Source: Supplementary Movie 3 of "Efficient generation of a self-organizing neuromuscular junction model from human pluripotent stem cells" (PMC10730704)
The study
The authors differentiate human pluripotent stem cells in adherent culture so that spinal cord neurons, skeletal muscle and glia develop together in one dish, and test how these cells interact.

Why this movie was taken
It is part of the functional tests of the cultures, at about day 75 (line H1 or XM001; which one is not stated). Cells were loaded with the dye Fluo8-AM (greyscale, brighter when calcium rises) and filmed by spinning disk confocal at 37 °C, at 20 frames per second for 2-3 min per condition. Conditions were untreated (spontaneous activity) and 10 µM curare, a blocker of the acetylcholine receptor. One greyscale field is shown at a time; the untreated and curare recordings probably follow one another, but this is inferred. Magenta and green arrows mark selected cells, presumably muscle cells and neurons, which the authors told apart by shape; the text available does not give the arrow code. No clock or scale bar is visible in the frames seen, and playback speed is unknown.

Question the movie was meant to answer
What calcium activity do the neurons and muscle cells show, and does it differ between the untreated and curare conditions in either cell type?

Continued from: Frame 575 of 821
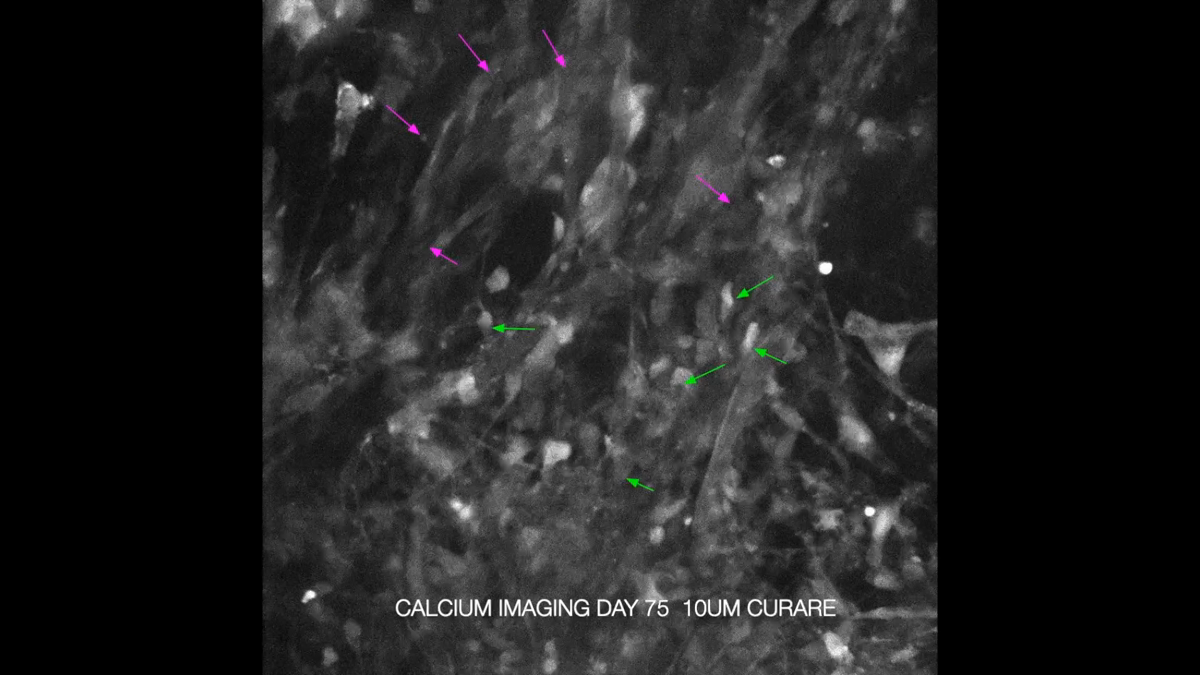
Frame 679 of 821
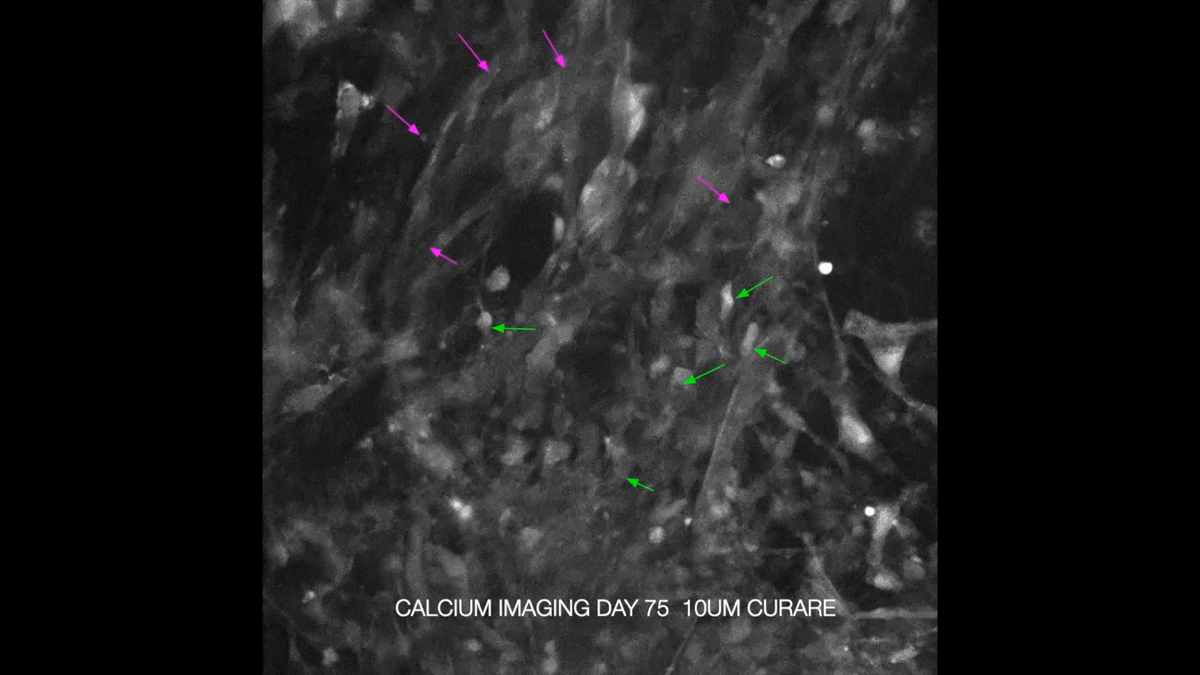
Under curare the muscle remains silent and the tissue motionless, while several cells in the neuron-rich region come down from raised calcium at different times. No marked myotube lights along its length, so a second long interval without transients strengthens the case for nicotinic, nerve-driven firing in the untreated culture.

A compact, unmarked cell in the row beside the deepest marked neuron holds bright until about frame 600, then returns to baseline by about 660, with its outline still visible. A cell farther toward the muscle begins fading sooner, and the elongated cluster fades more gradually. Staggered declines suggest that each cell clears its own calcium load, probably by pumping and extrusion after activity, rather than switching off as one network. Neurons or glia could do this.

One marked neuron is active: the isolated one beside the muscle brightens by about a fifth near frames 590 to 615, falls back by about 650 and rises again more weakly near 680. Because the tissue is still, this is probably a modest calcium rise. One elongated marked neuron also steps up by roughly a tenth near frame 617, too little to be sure. Curare has therefore not silenced calcium signalling in every marked neuron.

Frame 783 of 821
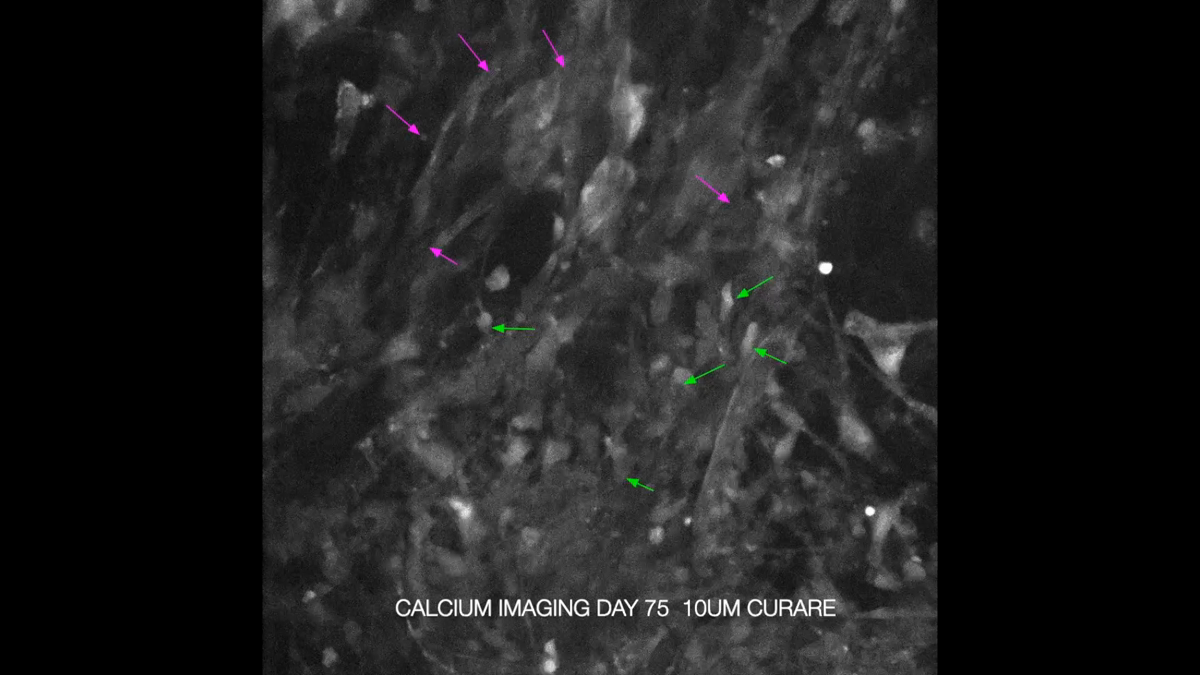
The muscle remains silent under curare: no marked myotube lights along its length and the tissue does not twitch, making this a third long interval without the transients that recurred when untreated. The simplest reading is still that acetylcholine acting on nicotinic receptors drove that earlier firing. Because no washout or direct stimulation is shown here, a general loss of muscle excitability cannot be ruled out.

Calcium signalling continues outside the muscle. In the neuron-rich region one unmarked cell rises by about two fifths to a peak near frame 730 and recovers, while a small pair at its far edge brightens by about half between frames 700 and 750 and stays bright. A cell near the large branched cell rises from about frame 720 to 775. Their slow, separate rises would suit neuronal bursts or glial signalling.

The marked neurons show no clear new transient: the isolated one has come down from its earlier rise, and the deepest one stays faded.

A very bright cell gains a visible extension after about frame 755. Its neighbours do not move, so calcium rising into an existing process explains this better than growth or tissue movement.

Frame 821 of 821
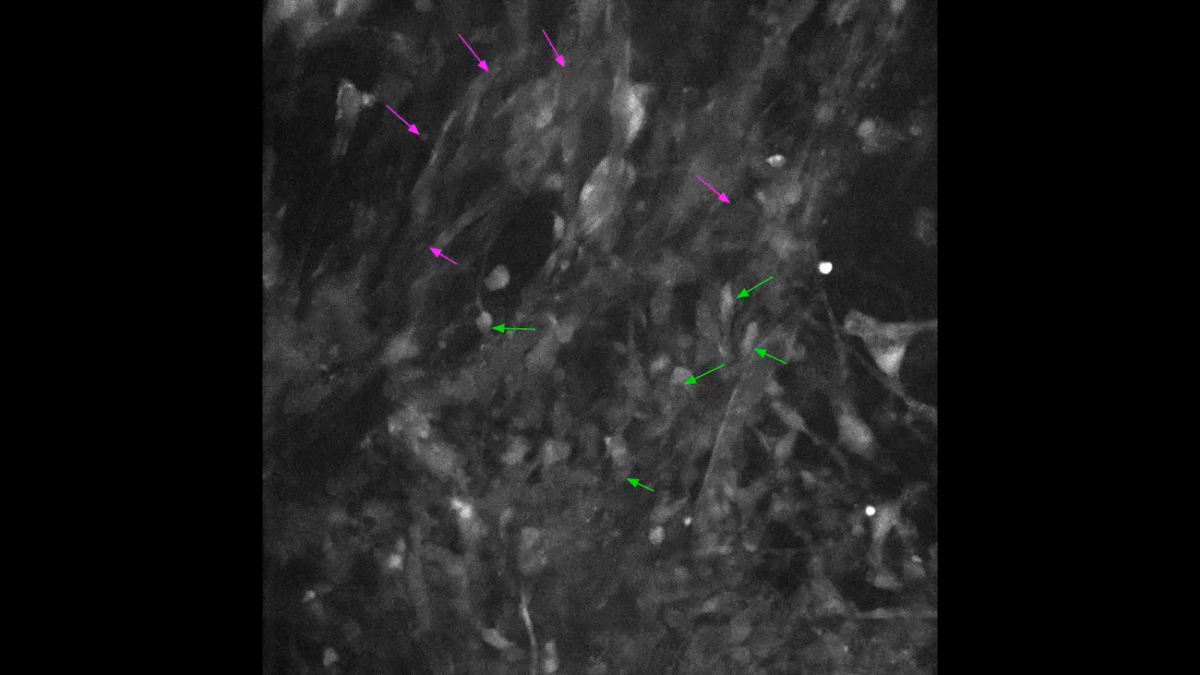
The muscle ends the recording still silent under curare: no marked myotube lights along its length and the tissue stays still, so nerve-driven nicotinic activation remains the best explanation for the untreated firing. With no washout or direct muscle stimulation shown, the movie cannot establish that these fibres could still respond.

Outside the muscle, unsynchronised calcium changes continue. The compact, unmarked cell in the row beside the deepest marked neuron, which had fired and recovered earlier under curare, fires again: it peaks near frame 793 and is back at baseline by about 815. The same cell can therefore load and clear calcium repeatedly with the blocker present. Another compact cell near the very bright cell lights at about frame 803 and stays bright, and the small pair at the far edge dims near the end, so its earlier rise was reversible. A curved process lights at the far edge in the last frames. Neurons or glia could do this.

Among the marked neurons, only the isolated one shows a possible brief rise, of about a tenth, near frame 793; the two elongated ones dim slightly. Signalling in the neuron-rich region under curare is well supported, but which of these cells are neurons is not.

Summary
In this culture, neurons lie beside myotubes. Nerve-released acetylcholine should open nicotinic receptors, depolarise the muscle and release stored calcium, which Fluo8 reports. From frame 1 to 431, presumably untreated, all five marked myotubes fired repeated calcium transients, each with its own rhythm: the one nearest the neurons about every 30 to 40 frames, a far narrow one about every 26, a far broad one about every 8, one at the muscle's edge every 5 to 6 frames or faster, and one only occasionally. After about frame 385 three of them quickened together. Tissue jerked in step with the transients, so the cells were probably contracting. The marked neurons showed no clear transients, while the large branched cell and processes near it changed slowly.

A cut at frame 433 opened the second recording, labelled 10 µM curare by frame 471. From there to frame 821 no marked myotube lit and the jerking stopped, as expected if curare occupied the muscle's receptors. Cells in the neuron-rich region rose and fell slowly and out of step, including the deepest marked neuron (471-575) and, more weakly, the isolated one (575-679).

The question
For muscle, the difference is clear: well over a hundred transients in five marked myotubes when presumably untreated (1-431) and none after the cut (433-821). Muscle-region movement fell more than tenfold, from several tenths of a pixel per step to about 0.02, which does not depend on which cells are in focus. Unequal rhythms alone could have been intrinsic, but their joint loss under curare supports nicotinic, nerve-driven activity. In human sensorimotor organoids, spontaneous contractions were likewise inhibited by curare and by botulinum toxin (PMC8346474). It is one field, without washout or direct muscle stimulation, and the focal plane changed between recordings, so lost excitability is not excluded. In this paper's brightfield movie at day 75, tissue movement under curare was less than half that of the untreated culture.

For neurons, signalling persisted, but the comparison is weak. No marked neuron clearly fired before curare; under it, one rose and fell strongly and another modestly, and many unmarked cells showed slow transients through frame 821. Fixed landmarks stayed sharp and still, so these are calcium changes rather than focal drift. The two recordings sample different cells, so the movie shows that curare did not abolish activity in the neuron-rich region, not that it left it unchanged.

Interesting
First, neighbouring myotubes kept separate rhythms, yet three quickened together after about frame 385. They may belong to different motor units whose neurons share excitation. I am confident of the rhythms, but not of their cause. Stimulating single optogenetically tagged motor neurons while imaging many myotubes would map the inputs.

Second, the large branched cell brightened over about 200 frames and later dimmed, and a nearby beaded process lit progressively along its length (79-105), outlasting muscle flashes. This could be glial calcium signalling responding to transmitter. I am confident of the slow changes and unsure of identity. Staining afterwards for GFAP, S100 and neuronal markers, then blocking purinergic or muscarinic receptors, would test this.

Third, slow, staggered transients in the neuron-rich region were about twice as numerous under curare (433-821) as before it. Motor axons excite inhibitory Renshaw cells partly through nicotinic receptors (PMC4016288), so blocking them could disinhibit neurons; handling during drug addition or an off-target effect could also contribute. My confidence is low because different cells were in view. Fixed-focus recordings before, during and after curare, compared with α-bungarotoxin, would test it.

